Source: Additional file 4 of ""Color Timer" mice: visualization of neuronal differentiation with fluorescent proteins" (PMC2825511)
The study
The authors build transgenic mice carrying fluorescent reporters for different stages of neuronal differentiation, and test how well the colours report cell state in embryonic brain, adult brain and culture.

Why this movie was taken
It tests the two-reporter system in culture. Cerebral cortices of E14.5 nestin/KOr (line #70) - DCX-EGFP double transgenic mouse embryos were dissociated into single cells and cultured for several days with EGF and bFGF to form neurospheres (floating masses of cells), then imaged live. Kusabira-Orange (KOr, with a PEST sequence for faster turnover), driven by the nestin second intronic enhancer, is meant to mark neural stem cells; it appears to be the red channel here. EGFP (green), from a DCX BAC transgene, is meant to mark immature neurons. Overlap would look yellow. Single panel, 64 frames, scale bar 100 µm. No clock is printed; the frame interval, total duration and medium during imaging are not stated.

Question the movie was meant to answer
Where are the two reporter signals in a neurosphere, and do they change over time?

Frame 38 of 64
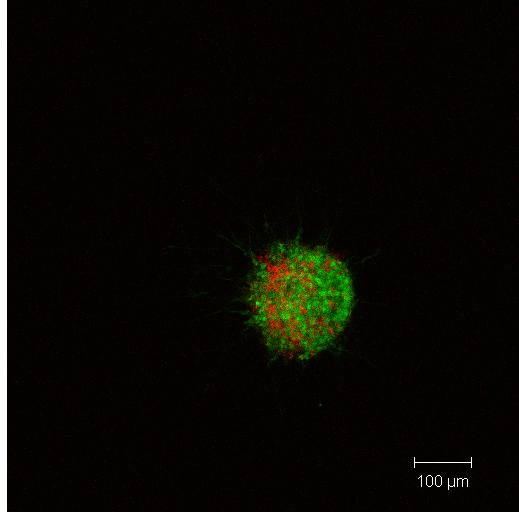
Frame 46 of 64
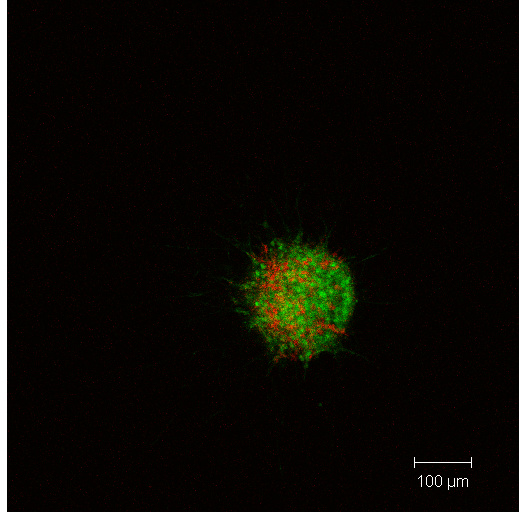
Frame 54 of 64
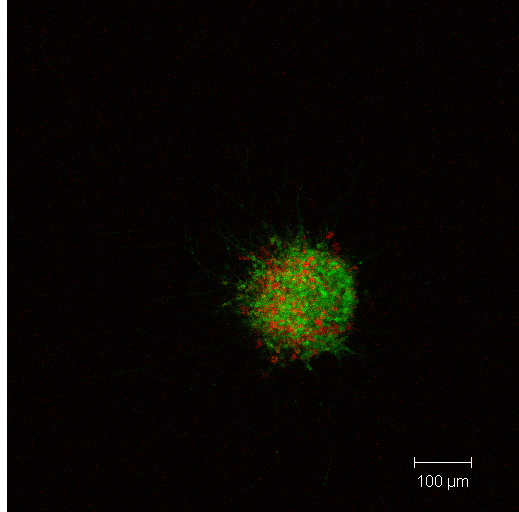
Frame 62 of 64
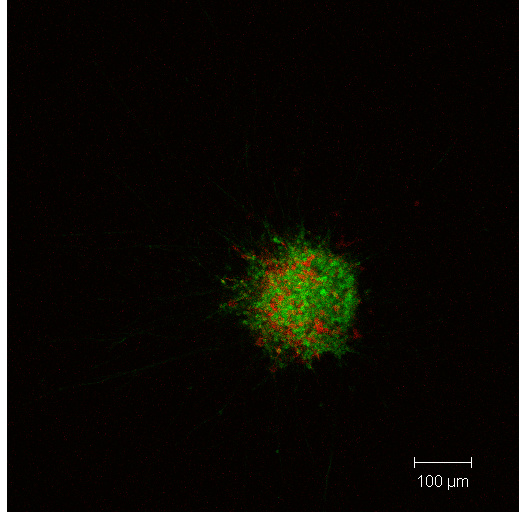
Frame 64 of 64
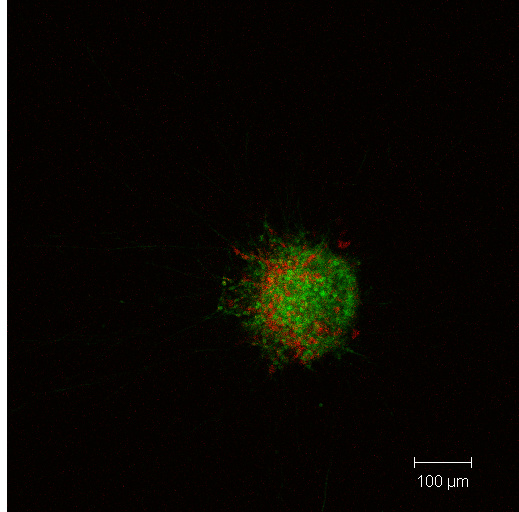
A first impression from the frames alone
KOr cells may cross the compact neuronal cap in single file and emerge at the rim. Seen: a KOr streak lengthens toward the rim (about frames 41-47), is replaced by rounded KOr clumps on roughly the same line (frames 49-54), and a separate KOr body then sits at or just outside the rim near where the streak had pointed (frames 60-64). The notes treat the streak and its break-up but do not link them to the later body. Inference: progenitors may be moving in a chain through the neuron-rich layer. The cells are not tracked between the stages and the optical plane changes at frames 51, 57 and 63, so the link is only positional.

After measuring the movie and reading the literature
A stem-cell streak reaches a neurosphere's edge
In one ball of cultured mouse brain cells, a streak of stem-cell-marked signal fills in through the neuron-rich shell and a marked body later grows just outside the same spot, but the movie cannot show that cells walked out one behind another.

The test that matters, following nuclei from streak to edge in depth, cannot be done on this movie. What follows rests on one streak and one later body in one sphere.

Neurospheres from embryonic cortex hold stem-like cells (KOr, red) and young neurons (DCX-EGFP, green). Here the right side is a green-rich shell. The first reader proposed that red cells cross it in single file and emerge. The picture sequence is real; the crossing is not established.

From frame 41 to 46 the bright red edge moves about 17 µm along one line at the lower right while the green edge hardly moves. By frames 46-47 there is a red streak 55-58 µm long. Neighbouring frames stay equally alike, so refocusing did not make it. But it is not a column marching outward. Red clumps lay on the line by frames 37-38, a faint line touched the rim by 40-41, and the doubling in length is two clumps joining. The two bright nodes in frames 46-50 stay within 2 px. Red also closes on the rim at two or three other angles of 36 tested. One to a few elongated progenitors with an end at the surface fit this as well as or better than a moving file; cortical KOr cells have that long shape.

The streak then splits, focus jumps at frame 51, and its outermost clump slides along the rim. In the steady frames 57-62, a dim red spot appears about 17 µm outside the edge, a rim clump joins it, and red there rises 3.4-5.4-fold without a matching green rise. This favours exit at that place. Against a firm link, the first spot is already detached, another outside body also brightens 3.3-fold, and red bodies occupy 3-11 of 36 rim sectors late in the movie. Among brighter bodies on the cap-side half there are only two sites, one at the streak, though dimmer ones lie elsewhere. An unrelated body entering focus keeps about a 30% chance.

The paper's text and all its figures show no such event. Radial exit of nestin-positive cells from plated spheres is known (PMC2717141). What remains new is one live glimpse of a red path inside the sphere before a body appears outside. Confocal stacks with a nuclear label in several spheres would decide.

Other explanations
1. True single-file (chain) migration through the neuron layer, about 15%. For: beaded profile (2 nodes in frames 46-47, 4 peaks in frames 48 and 61) lined up with the later body. Against: 2 of 2 nodes followed in frames 46-50 stay within 2 px; an earlier clump moves inward, x=332 to 326, frames 37-43; clumps were there beforehand; red remains on the inner line to frame 62.
2. Unrelated body that comes into focus or drifts from another depth or the substrate, about 30%. For: detached and dim at frame 58; another outside body brightens too; red bodies occupy 3-11 of 36 ten-degree bins round the rim in frames 53-64, so some coincidence is expected. Against: merging of the rim clump and the spot in an unbroken plane; total sphere red falls slightly and the upper-right body dims over frames 57-62, so no general rise.
3. Focus, display or spectral artefact for the streak itself, about 5%. Against: flat correlation; at most 8 saturated red pixels in the sphere box; the streak is red where green is low. EGFP and KOr emission overlap, but green bleed-through would make red follow green, and it does not.

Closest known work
Nearest: PMC2717141 (opened). Human neurospheres on laminin after growth-factor withdrawal: cells leave the edge at 90 degrees in straight lines, and nearly all migrated cells are nestin-positive at 24 h. Same: nestin-type cells leave radially. Differs: human, fixed stains and phase-contrast, path inside the sphere not seen.
PMC8915868 (opened): nestin-positive cells leave plated human spheres with radial-glia-like form. Differs: measured outside the sphere.
PMC3553067 (opened): chimeric enteric neurospheres show cells mixing inside a sphere over 96 h. Differs: enteric, no live single-cell tracks, postmitotic cells move inward.
PMC10610048 (abstract only): radial migration from an adhering hippocampal neurosphere.
Left as new: one live view, in one sphere, of a nestin-reporter streak inside a DCX-rich layer before a body appears outside. None of the search results described this by title and abstract; the search was limited.

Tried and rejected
Focal jump as cause of the streak: rejected. Stage drift: one large shift, 31.5 px at frame 22, long before. Lengthening as pure tip advance: only partly right, two clumps join. Front advance as unique to the streak: rejected, 3-4 of 36 angles pass (adjoining angles can cross neighbouring clumps). Brightening as specific proof of arrival: rejected, another outside body brightens too. Rim clump of frames 51-56 as the tracked body: not accepted (slides along rim, then a jump at 57). Saturation: at most 8 red pixels. No second persistent thin radial streak was found, though dense red on the left limits the detector.

